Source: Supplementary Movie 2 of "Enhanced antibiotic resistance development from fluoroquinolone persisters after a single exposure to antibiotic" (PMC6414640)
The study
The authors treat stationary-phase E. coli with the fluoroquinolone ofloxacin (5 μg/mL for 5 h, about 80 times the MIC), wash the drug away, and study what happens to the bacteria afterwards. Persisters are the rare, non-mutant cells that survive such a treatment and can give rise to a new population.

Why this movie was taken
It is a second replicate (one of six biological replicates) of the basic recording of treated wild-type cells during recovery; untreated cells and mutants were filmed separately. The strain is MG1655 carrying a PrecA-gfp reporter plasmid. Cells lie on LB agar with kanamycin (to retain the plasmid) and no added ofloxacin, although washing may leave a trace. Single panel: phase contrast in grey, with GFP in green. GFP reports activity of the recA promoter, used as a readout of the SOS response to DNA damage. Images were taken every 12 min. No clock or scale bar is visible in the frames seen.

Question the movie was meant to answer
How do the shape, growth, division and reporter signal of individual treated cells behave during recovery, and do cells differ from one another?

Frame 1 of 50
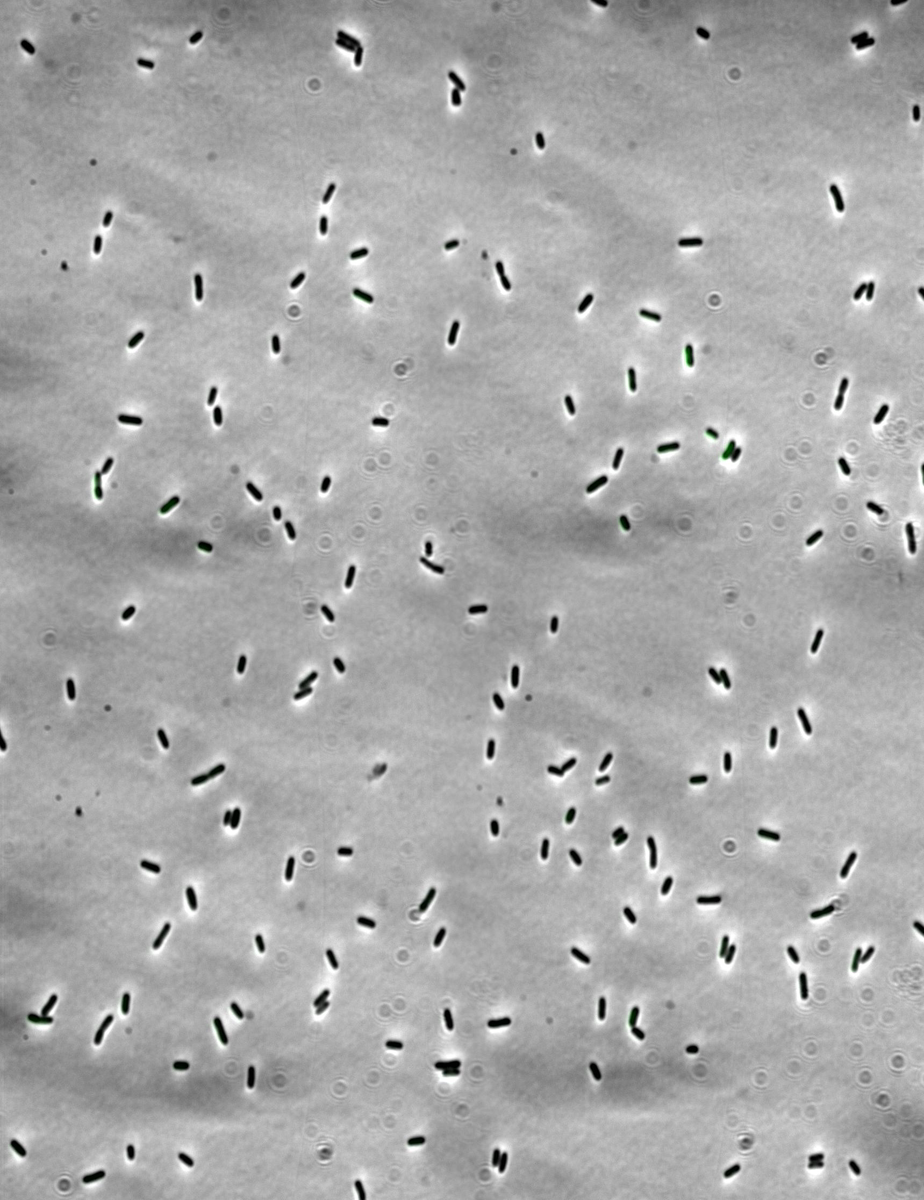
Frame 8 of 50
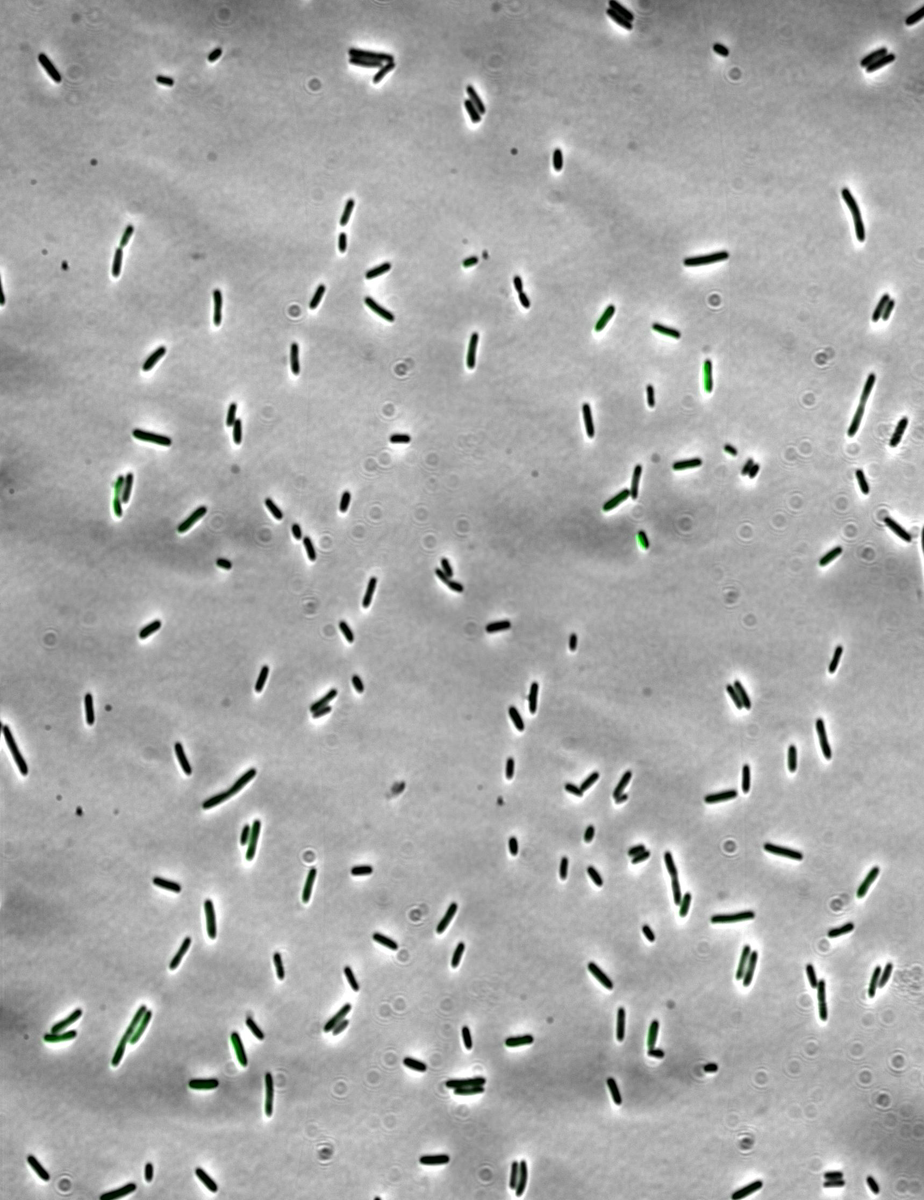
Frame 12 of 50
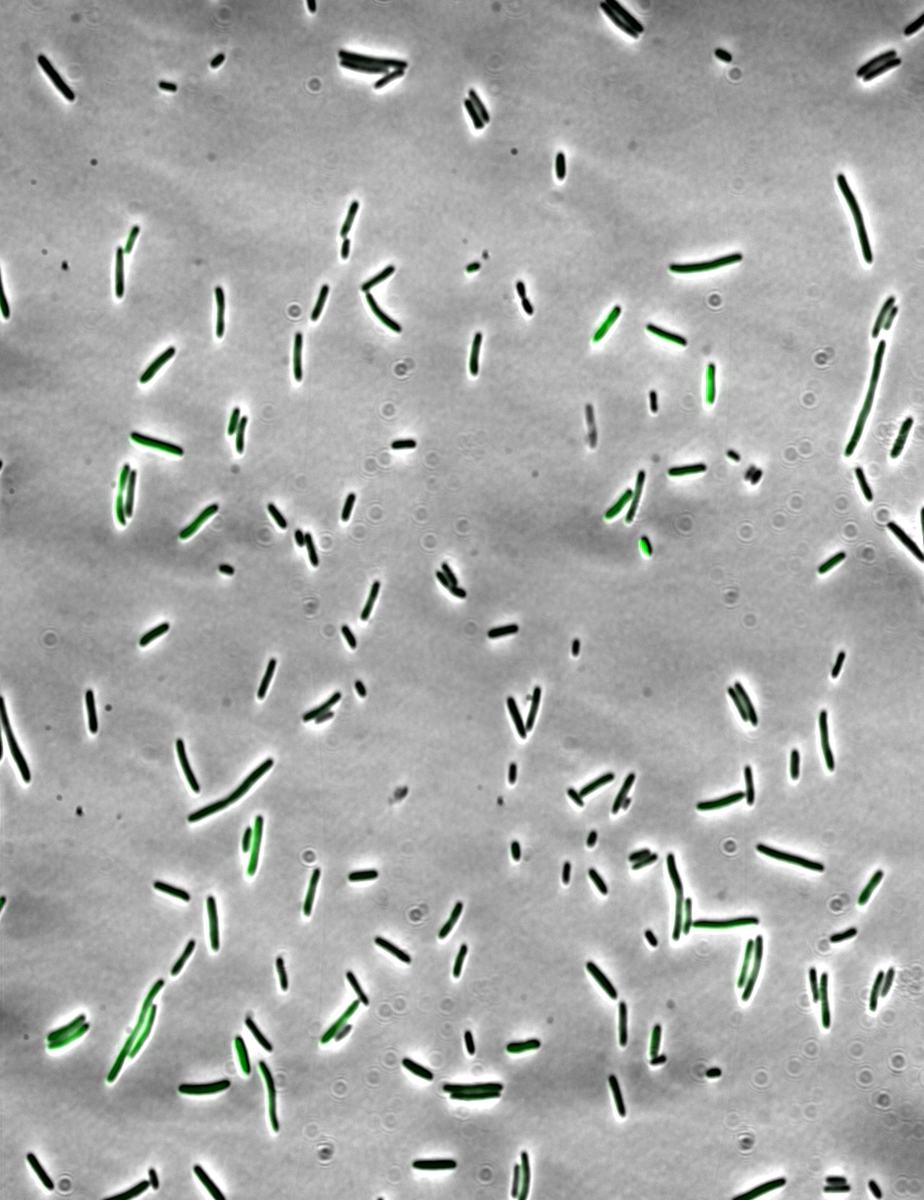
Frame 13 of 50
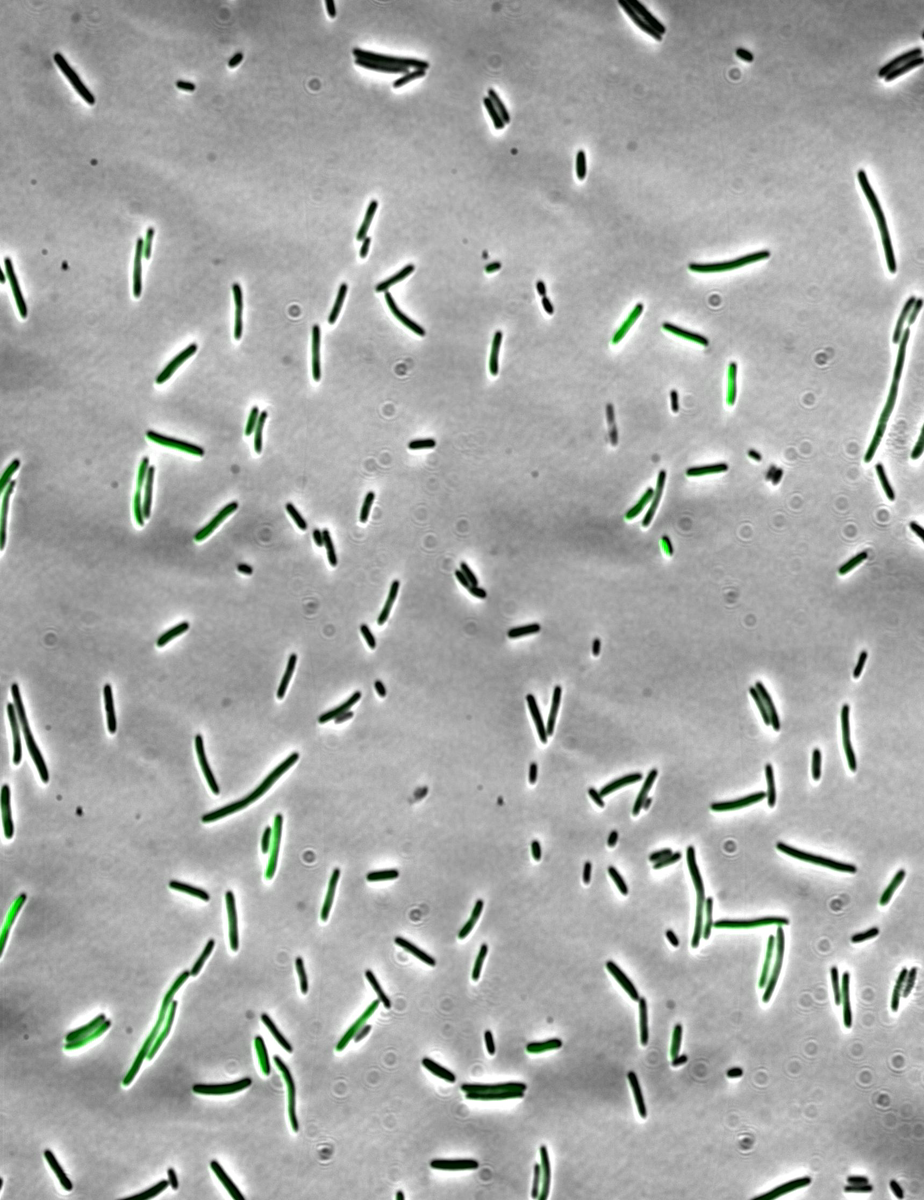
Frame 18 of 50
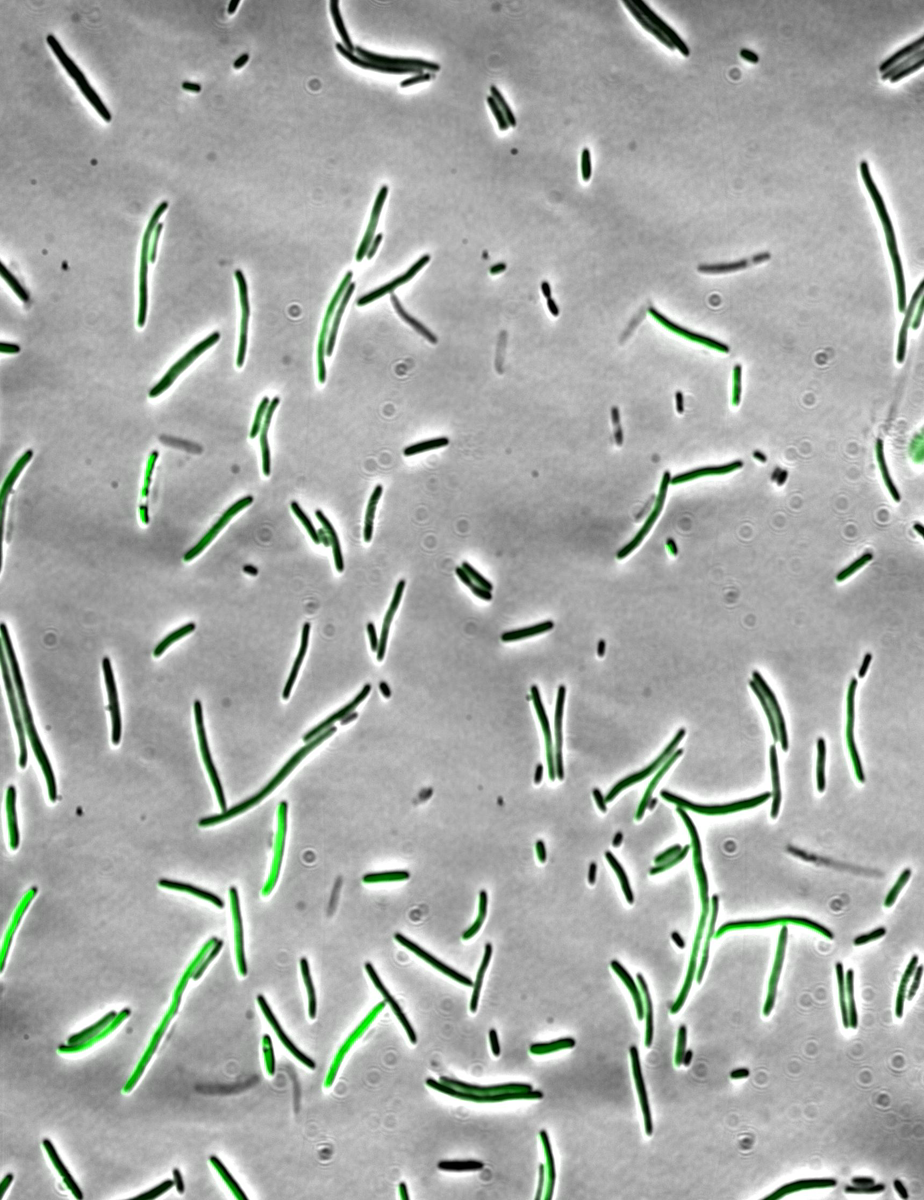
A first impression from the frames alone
The successful founder is a late, dim starter with a modest, level reporter signal. The founder takes about 2.5 h to double, lengthens with modest PrecA-gfp and then divides, while many earlier growers lyse or stall. A longer lag could give repair more time before replication meets the breaks, or this cell may simply have had less damage or fewer plasmid copies (inference). One lineage cannot separate these, but the order of events suggests testing whether lag predicts fate.

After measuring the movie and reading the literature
The colony founder was neither late nor exceptional
The one treated bacterium traced to the large colony doubled in about 2.4 hours, later than 41 but earlier than 18 of the 66 neighbours that doubled, with a modest but rising glow, and two of three founders in another recording glowed brightly.

The test this idea needs, lag and early reporter signal against fate in many founders, cannot be run here. This movie gives one founder traceable from the start, and nothing in it measures damage, repair or plasmid copies.

I traced the low-GFP patch backwards. Its founder is a short rod in the lower left that becomes a filament, enters the central field at frames 26-28 and septates around frames 31-34. It is not the dim rod of the nearby pair, which never grows.

The first reader's raw description is partly right. The founder's area doubles at 144 min. Its signal at frame 13 is at the 19th percentile of growers, but at frame 1 it is at the 69th. It rises about sevenfold to frame 22 and only then stays roughly level.

'Late' does not hold. Of 66 doublers, 41 were earlier, 6 others tied and 18 were later; counting cells not yet doubled, about half had doubled by then. Its first area gain comes early, though that rank is noisy in so short a cell. Fourteen other doublers were as dim at frame 13; eight were also as late, and none was seen to found a colony by frame 34. They are imperfect matches, since three doubled only at frames 23-26.

Some measurements favour the reader. The 21 doublers that lysed had doubled earlier than the 41 still intact (median frame 10 against 12, p=0.012) and were brighter (p=0.008); none of the 14 dim ones lysed. This is exploratory, unblinded and from one field. Late starters have had less time to die, and the timing difference weakens to p=0.054 without them. Staying intact is not recovering.

In replicate 1, two of three founders became strongly green, although one of those was still dark at frame 13 and doubled at frame 11, mid-range. The third was dim but entered from outside. Automated fate comparisons there were null, on 2-3 lysed growers. Untreated cells divide with little filamentation.

The paper already plots length and fluorescence for five persisters, from dim to bright, and states that neither consistently distinguishes persisters. Reviewers raised weak GFP in two of five. This founder is probably the paper's Persister 4 (inference).

Delayed growth is known to raise fluoroquinolone persistence in populations. This one founder adds no evidence for it; what remains is a weak lysis trend that pooled replicates could test.

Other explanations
1. Longer lag allows repair before replication (first reader), ~10% as the cause here. For: delayed growth after fluoroquinolone raises persister levels in populations (PMC13592689); weak lysis trend here. Against: the founder elongates early and its doubling is near the median; not repeated in Movie 1. Replication and repair are not seen in the movie.

2. Less initial damage, ~25%, compatible with the main reading. For: modest reporter, fast later growth. Against: it still filaments to ~480 px and GFP rises ~7-fold. Damage not measured.

3. Fewer plasmid copies or less reporter maturation: cannot tell. Reporter is plasmid-borne; no second colour. Its frame-1 signal is above the growers' median, which gives no support.

4. Exposure-time bias behind the timing trend, ~60%. For: late starters have had less time to lyse; p rises to 0.054 without the latest doublers; unlysed is not recovered. Against: the brightness difference was not tested for this bias and may be real.

5. Wrong cell traced, ~5%. The first reader gave no coordinates. My trace has no gap at 12 min spacing, but automatic tracking stopped at frame 22 and the rest is by eye.

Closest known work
PMC6414640 (source, opened) is nearest: same experiment, same variables plotted, and the text states they do not separate persisters. What is left: only an exploratory lysed-versus-intact comparison in one movie.

PMC13592689 (opened at passages): cites earlier work that growth inhibition after fluoroquinolone gives time for repair and raises persister levels. Same idea; imposed population delay, not natural single-cell lag.

PMC11077951 (opened at passages): reports from earlier work that volume expansion and division time differ between persister subtypes with one and two chromosomes, and that uvrD-deficient persisters resume growth later. Ploidy not measured here.

PMC12074638 (opened at passages): ciprofloxacin persisters may or may not filament, then give normal progeny; those were growing before drug.

PMC6584399 (Goormaghtigh and Van Melderen 2019): seen only as a citation, not opened. PMC12787295: search abstract only.

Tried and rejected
Automated lysis calls mislabelled bundled filaments, so fates of the 66 doublers were re-read by eye. Label tracking of the founder failed on contact after frame 22; replaced by a fixed box for GFP and a minimum-cost path for length. The founder as the dim pair member was rejected. Movie 1 fate statistics came out null (timing p=0.80, brightness p=0.66) but rest on 2-3 lysed growers and unchecked automated fates. The Movie 1 pair was not separated. Late-dividing green filaments at the left edge and right of the main movie were seen but not traced to founders.

